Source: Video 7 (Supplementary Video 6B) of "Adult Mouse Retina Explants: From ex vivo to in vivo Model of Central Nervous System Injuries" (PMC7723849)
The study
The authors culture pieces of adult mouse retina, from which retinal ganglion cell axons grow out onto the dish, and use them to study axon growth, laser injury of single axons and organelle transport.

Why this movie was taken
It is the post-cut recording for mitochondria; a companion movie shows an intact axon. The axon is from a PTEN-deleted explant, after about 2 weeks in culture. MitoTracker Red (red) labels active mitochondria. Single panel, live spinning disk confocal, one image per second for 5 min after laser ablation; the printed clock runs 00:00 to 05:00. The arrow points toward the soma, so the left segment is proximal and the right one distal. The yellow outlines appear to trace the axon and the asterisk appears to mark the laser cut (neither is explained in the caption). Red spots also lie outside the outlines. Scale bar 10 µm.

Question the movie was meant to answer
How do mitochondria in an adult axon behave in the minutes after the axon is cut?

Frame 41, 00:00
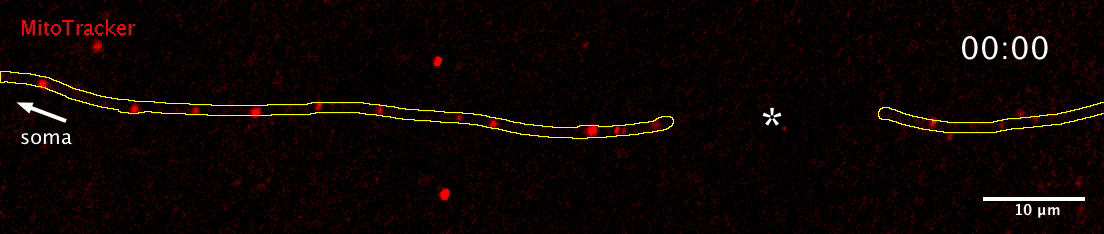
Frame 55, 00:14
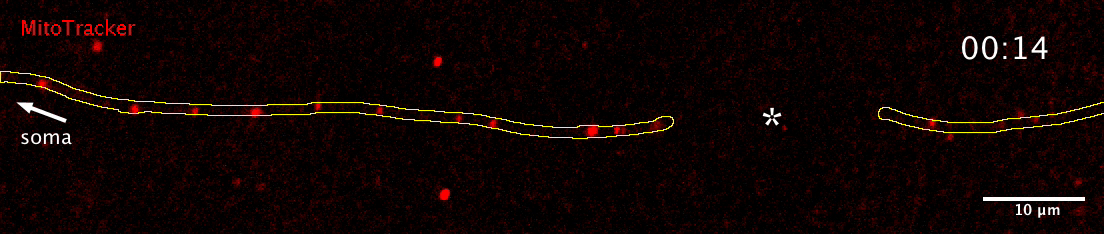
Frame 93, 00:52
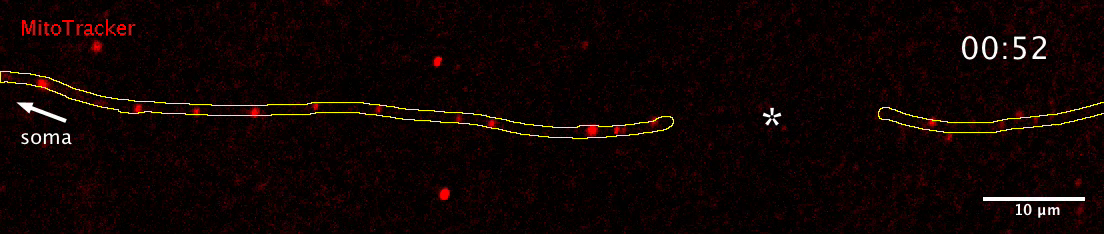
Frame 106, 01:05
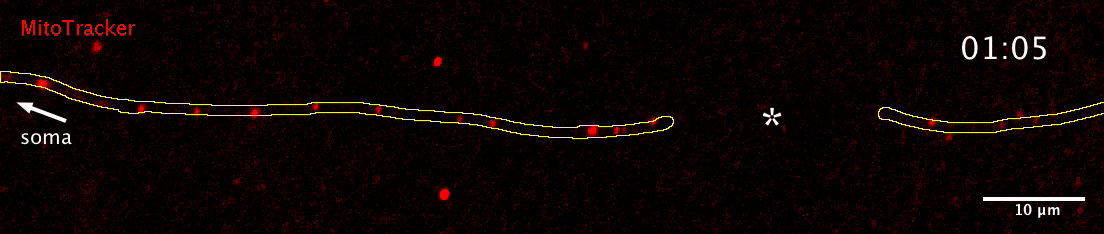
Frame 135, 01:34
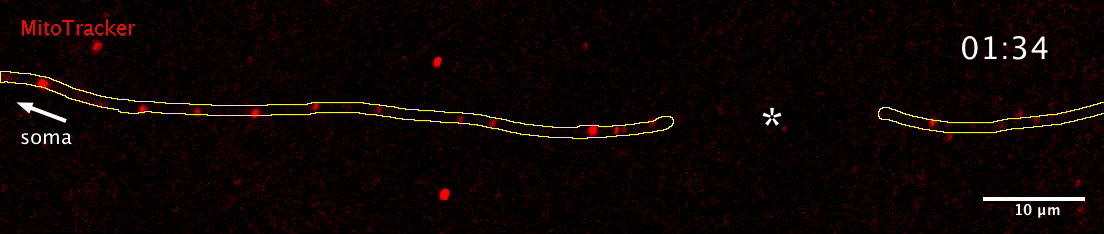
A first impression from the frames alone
Small stump mitochondria lose MitoTracker far from the wound while the ones near the tip keep it. Seen: six small mitochondria well back from the cut end 35-50% weaker than at 00:00 (my notes' estimates). They include the one that creeps. The bright mitochondrion near the tip, its small tipward neighbour and the tip organelle end little changed, as do off-axon spots. Established: calcium entry and depolarisation would be expected to be worst at the wound. Inference: the inverted pattern could mean that small mitochondria well back are depolarising gradually or losing dye, or that survivors near the tip had already equilibrated before recording. Caveats: the brightest organelles look saturated, which could hide their losses, and the elevated-background frames leave open some per-frame intensity scaling. A slow tilt or depth change limited to this stretch of axon is not excluded.

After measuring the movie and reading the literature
Cut-axon mitochondria fade; wound-end sparing not shown
In one cut nerve fibre, seven mitochondria set back from the cut lost a fifth to a half of their dye signal in five minutes, but the same seven also faded before the cut, nearly as much once corrected, and the apparent sparing next to the wound rests on over-exposed or out-of-focus spots.

When an axon is cut, calcium enters at the wound, so mitochondria nearest the cut should suffer most. The first reader saw the reverse: small mitochondria 17-53 um back lost MitoTracker while those near the tip kept it. The reader named a refutation: equal fading in the uncut recording.

That control exists, and comes out mostly against an injury reading. Video 6A is the same axon before the cut. Over five minutes the same seven mitochondria fall to a median 0.76 uncut and 0.60 cut; divided by off-axon spots, 0.72 and 0.65. Fading is faster after the cut in 6 or 7 of 7 in every window, but the corrected excess is about 7-10 points, clipping before the cut may hide more intact fading, and P7 and P8 do not follow in one window.

The fade itself is real: 7 of 7 mid-stump mitochondria drop to 0.54-0.79 in core intensity, while most off-axon spots hold; three dim ones do not hold fully. Most spots do not widen as they dim, which argues against simple defocus.

The spared tip does not hold. Of four near-tip organelles, one is clipped throughout, one lies outside the imaged plane, tripling in brightness when the focus jumps at 01:37-01:38, and one small unclipped spot falls to 0.66 like the distant ones. Only its neighbour is relatively spared, at 0.86, partly clipped. At 62 um, beyond the fading stretch, P1 and its shaft brighten, so there is no inverted gradient; tilt could produce this, and the focus-jump test is too weak to exclude it.

Across the cut itself, a rough gain correction suggests mid-stump mitochondria had already lost about half their signal or more before the clock started, and the long one had rounded up. This larger step is approximate and its cause untested.

The paper analyses movement only. Its Fig. 5F kymographs appear to be this axon: trace spacing matches and a pale line marks the same odd seconds. Paling is visible in both the intact and cut panels, unremarked. Nearest known work is mitochondrial shortening after axotomy (PMC8209475) and later loss of potential dye in severed axons (PMC8973397).

Verdict: real fading in one axon, largely shared with the uncut state; the headline pattern is saturation and focus. Unclipped z-stacks with TMRM plus a matrix protein, cut and uncut at identical gain, would settle the rest.

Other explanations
1. Tilt or lift of the stump (30% as a main contributor). For: P1 and soma-ward shaft brighten as P2-P8 dim; sideways drift up to ~2 px; P8, tip, D1, D2 brighten 1.3-3.3x in frames 138-139, so the axon is not in one plane; P8's loss could be all focus (10.8 there against 11.2 at start). P8's major-axis width grows. Against: P2-P7 do not selectively recover in that plane (0.93-1.24x, like off-axon spots). That probe samples one direction and frame gain is unknown, so it is weak.
2. Injury-driven depolarisation or dye leak as the main cause of the slow fade (25%). For: faster after the cut in 6-7 of 7. Against: normalised excess small; P7, P8 at 60-300 s; P1 rises.
3. Saturation making the spared class: 85% for P9, unlikely alone for x~617.
4. Display scaling in 6B (<5%): spots and background flat. It does matter for comparing 6A with 6B.
5. Drawn outline hiding organelles (<5%): masked fraction changes by at most ~0.1.
6. True inverted gradient with protected tip (5%): 1 of 4 near-tip organelles supports it, the small spot beside it contradicts it.

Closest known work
Nearest: PMC8209475 (opened): axotomy shortens axonal mitochondria through Drp1 and mitochondrial calcium uptake, at 30 min in vitro and strongest near the lesion at 2 h in vivo. Same: mitochondria near a cut shorten. Differs: length not dye, later, gradient in the expected direction. PMC8973397 (opened): states axotomy triggers mitochondrial depolarisation and shows TMRE loss 3.5 h after cutting sensory axons; differs in severed distal axons, hours, endpoint. PMC11686342 (opened): laser axotomy of human iPSC neurons gives a fission wave toward the soma; passages read report no dye loss in minutes. PMC11083894 (opened): lists photobleaching and photodamage among possible causes of changes on repeated imaging; bears on the bleaching reading. PMC5258718 (opened): transport after axotomy in zebrafish, no mitochondrial intensity in passages read. Left as new: only a minute-scale fade profile in one stump, largely shared with the uncut axon.

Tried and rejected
Kymographs. Saturation-aware Gaussian fits: P9's amplitude is not trustworthy because its core is clipped. Wide boxes mix the x~617 and x~626 organelles, so they were separated. Frames 138-139 as a z-probe: useful for tip and distal stump, not absolute, since frame 136 shows display gain changes nearby. My first draft read the fade mainly as injury; the normalised intact control shrank the difference, so I lowered that. MitoDsRed (Video_5) and LysoTracker movies (8, 9) have different labels or axons and were only looked at.

